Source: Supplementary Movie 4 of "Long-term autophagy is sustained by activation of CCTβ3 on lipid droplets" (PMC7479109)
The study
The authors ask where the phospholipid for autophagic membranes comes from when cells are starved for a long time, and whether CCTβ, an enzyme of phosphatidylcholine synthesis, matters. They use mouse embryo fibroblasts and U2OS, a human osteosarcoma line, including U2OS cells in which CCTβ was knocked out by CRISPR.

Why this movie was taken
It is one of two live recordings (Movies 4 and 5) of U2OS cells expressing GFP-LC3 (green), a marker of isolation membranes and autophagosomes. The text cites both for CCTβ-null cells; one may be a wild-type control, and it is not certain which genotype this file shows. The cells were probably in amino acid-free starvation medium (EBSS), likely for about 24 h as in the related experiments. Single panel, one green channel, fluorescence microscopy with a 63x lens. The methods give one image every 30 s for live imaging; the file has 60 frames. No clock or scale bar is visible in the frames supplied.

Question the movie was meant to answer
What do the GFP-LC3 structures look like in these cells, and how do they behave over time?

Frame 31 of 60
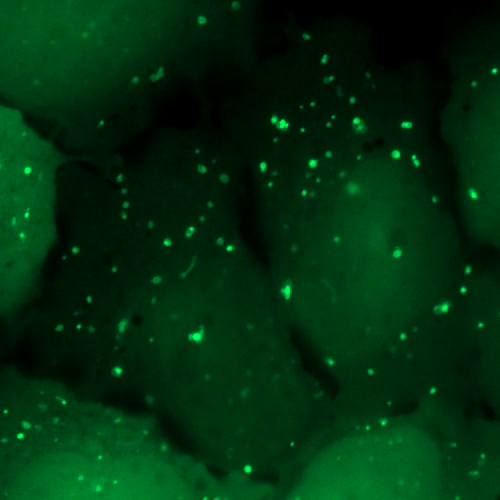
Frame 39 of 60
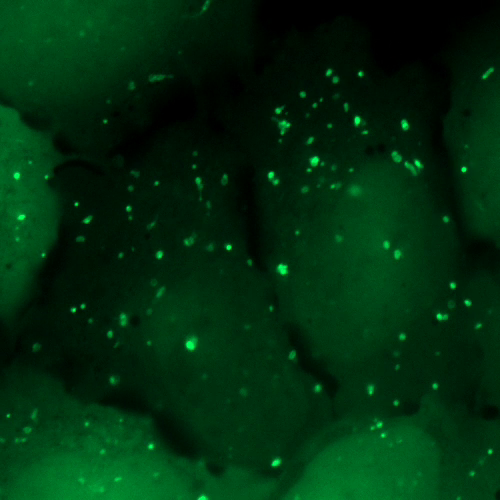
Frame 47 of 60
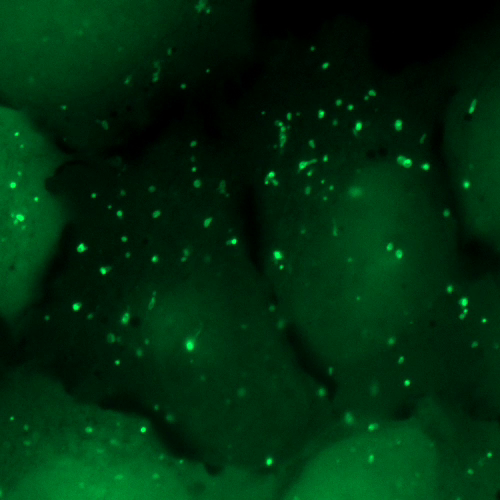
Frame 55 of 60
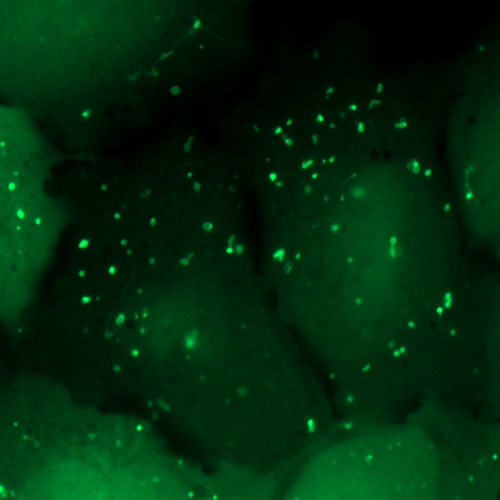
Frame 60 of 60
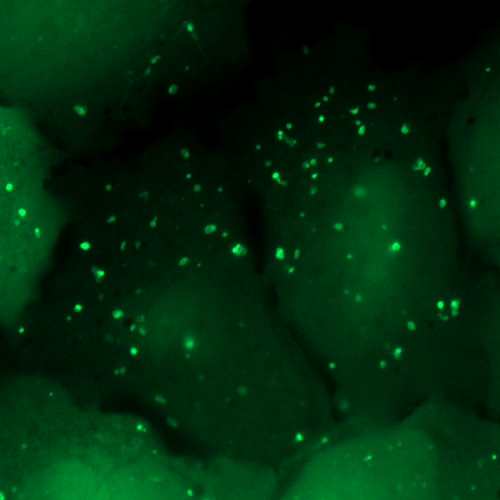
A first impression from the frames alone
Starlike nodes and threads resemble tubulated endolysosomes carrying LC3, not only isolation membranes. Seen: late in the movie a bright node in the upper left cell bears fine threads and links with a beaded strand; a body at the left edge of the right central nucleus becomes star-shaped near frame 56; a thread in the upper right cell ends on a round body and then disappears into it. Inference: several arms from one body are unusual for a simple cup-shaped isolation membrane, but familiar for tubulating lysosomes or endosomes. ATG8 conjugation to single membranes, a V-ATPase-ATG16L1 pathway activated by lysosomal stress, would label such membranes with LC3. That alternative is missing from the notes and would change the meaning of the structures.

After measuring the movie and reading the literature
Threads and star-shaped nodes among starved cells' autophagy membranes
In one movie of starved human cells, one of three named sites really is a bright autophagy-marker body with several thin threads, but threads are present throughout the recording and one colour cannot show whether they are lysosomes or the elongated autophagy membranes the authors already report.

First, what is missing: no test of membrane identity can be run. The movie has one green channel, and no lysosome marker, FIP200-null cells or matched electron microscopy. The lysosomal, single-membrane reading is untested, and so is the alternative I favour.

The shapes are partly as described. Of three named sites, one is a clear multi-arm node. In the upper left cell a bright body carries mobile threads in frames 48-60: two or more arms in 9 of 13 frames close to it, but only 4 of 13 further out. The same site is a compact spot at frames 28-32, a hooked beaded chain at 33-45, and has a long strand before the bright body is seen. It looks like a changing group of membranes. The second site, at the nuclear edge, is star-like for about two frames and may be touching vesicles. At the third a rod appears whole at frame 50, apart from the round body, contacts it and is gone by 57. The body brightens for about two frames, then keeps only about a fifth of the rod's signal. That fits neither a tubule growing out nor a simple lasting merger; focus change is possible. Elongated and branched objects do not increase late in the movie.

Movie 5 has similar threads and bridged bodies by eye, although its automatic count of elongated objects is lower than Movie 4's. Two sequences there, chosen by eye, go from rod or thread toward a round form; one ends as a clear ring. One rod in Movie 3, in mouse cells, rounds up beside a lipid droplet. This is what isolation membranes should do. But none of the three named sites in Movie 4 shows it.

The source paper already reports elongated GFP-LC3 in these movies and matches it to long double-membrane cups with thin tubules at their mouths. It does not describe nodes with arms. Tubules of autolysosomes containing LC3 are published in U2OS, and LC3-positive tubular lysosomes occur with CASM. What is left as new is a description of one node and one contact.

I put elongated isolation membranes or autophagosomes at about 55%, autolysosome tubulation 25%, overlap or focus 12%, CASM 8%. Seen: threads, their motion and their presence throughout Movie 4. Untested: what the membranes are, why they form, and whether CCTbeta loss matters, since no wild-type movie is confirmed.

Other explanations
1. Autolysosome tubulation (lysosome reformation) with LC3 on the tubule, about 25%. For: expected in long starvation; U2OS LAMP1 tubules with mCherry-LC3 are published (over 90% carried mCherry, under a VPS34 inhibitor), and reformation tubules lack lysotracker stain, so GFP could survive; site 1 has thin mobile arms. Against: there mCherry was attributed to stable protein accumulated in autolysosomes, while GFP is usually quenched in acid lumen (established knowledge); no budding and pinching seen. Test needed and not run: LAMP1 co-imaging.
2. CASM, LC3 on single-membrane tubulated endolysosomes (the first reader's view), about 8%. For: LC3-positive tubular lysosomes occur occasionally with CASM. Against: no lysosomal stressor added, no lysosome marker, LC3-II low in the knockout. Tests needed and not run: FIP200 loss, ATG16L1 K490A or SopF.
3. Overlap, touching vesicles, or movement and focus change between 30 s frames, about 12% as the whole explanation; likely for site 2 and possible for the sudden rod at site 3. Not an imaging artefact at site 1: moving arms exceed noise.

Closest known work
Nearest: PMC7479109 (opened; source): elongated GFP-LC3 and IMAT-bearing isolation membranes in the same cells. What is left as new: only the description of one multi-arm node and of thread-body contacts, n = 1 site each in Movie 4.
PMC4585463 (opened, passages): U2OS LAMP1 tubules containing mCherry-LC3, from autolysosomes; same line and tubule shape, but VPS34 inhibitor, complete medium, stable red tag and a lysosome marker. PMC13086666 (opened, passages): tributyltin causes CASM, and tubular LC3 structures are reported; different stress, with the FIP200 and SopF tests absent here. PMC5632962 (opened, passages): dynamic branching LC3 tubules induced by a bacterial toxin; GFP-LC3 CHO cells in starvation medium alone showed none, so starvation alone need not give branching LC3 tubules. PMC6054611 (opened, passages): unclosed phagophores in CHMP2A-depleted U2OS; no threads in the passages read. PMC7469489 (opened, passages): PCYT1A loss compromises autophagosomes; no tubules in the passages read. PMC12013414 (opened, search terms gave no match). PMC10561555, PMC11361636, PMC9082624 (CASM) and PMC6697732 (autolysosome tubulation): abstracts only, not opened.

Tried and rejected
Late onset: not supported, elongated and branched counts do not rise. Drift, saturation, repeats: rejected. Tubule growing from the round body at site 3: not supported, the rod was separate first; a lasting merger is not supported either, since most rod signal is not kept. First version of the count returned no output and was rerun. Not run: hand-scored thread validation, blind counting of rod-to-ring events, and Movie 2 (opened, not examined). Searches for the IMAT paper and for phosphatidylcholine loss with noncanonical LC3 found no direct match.

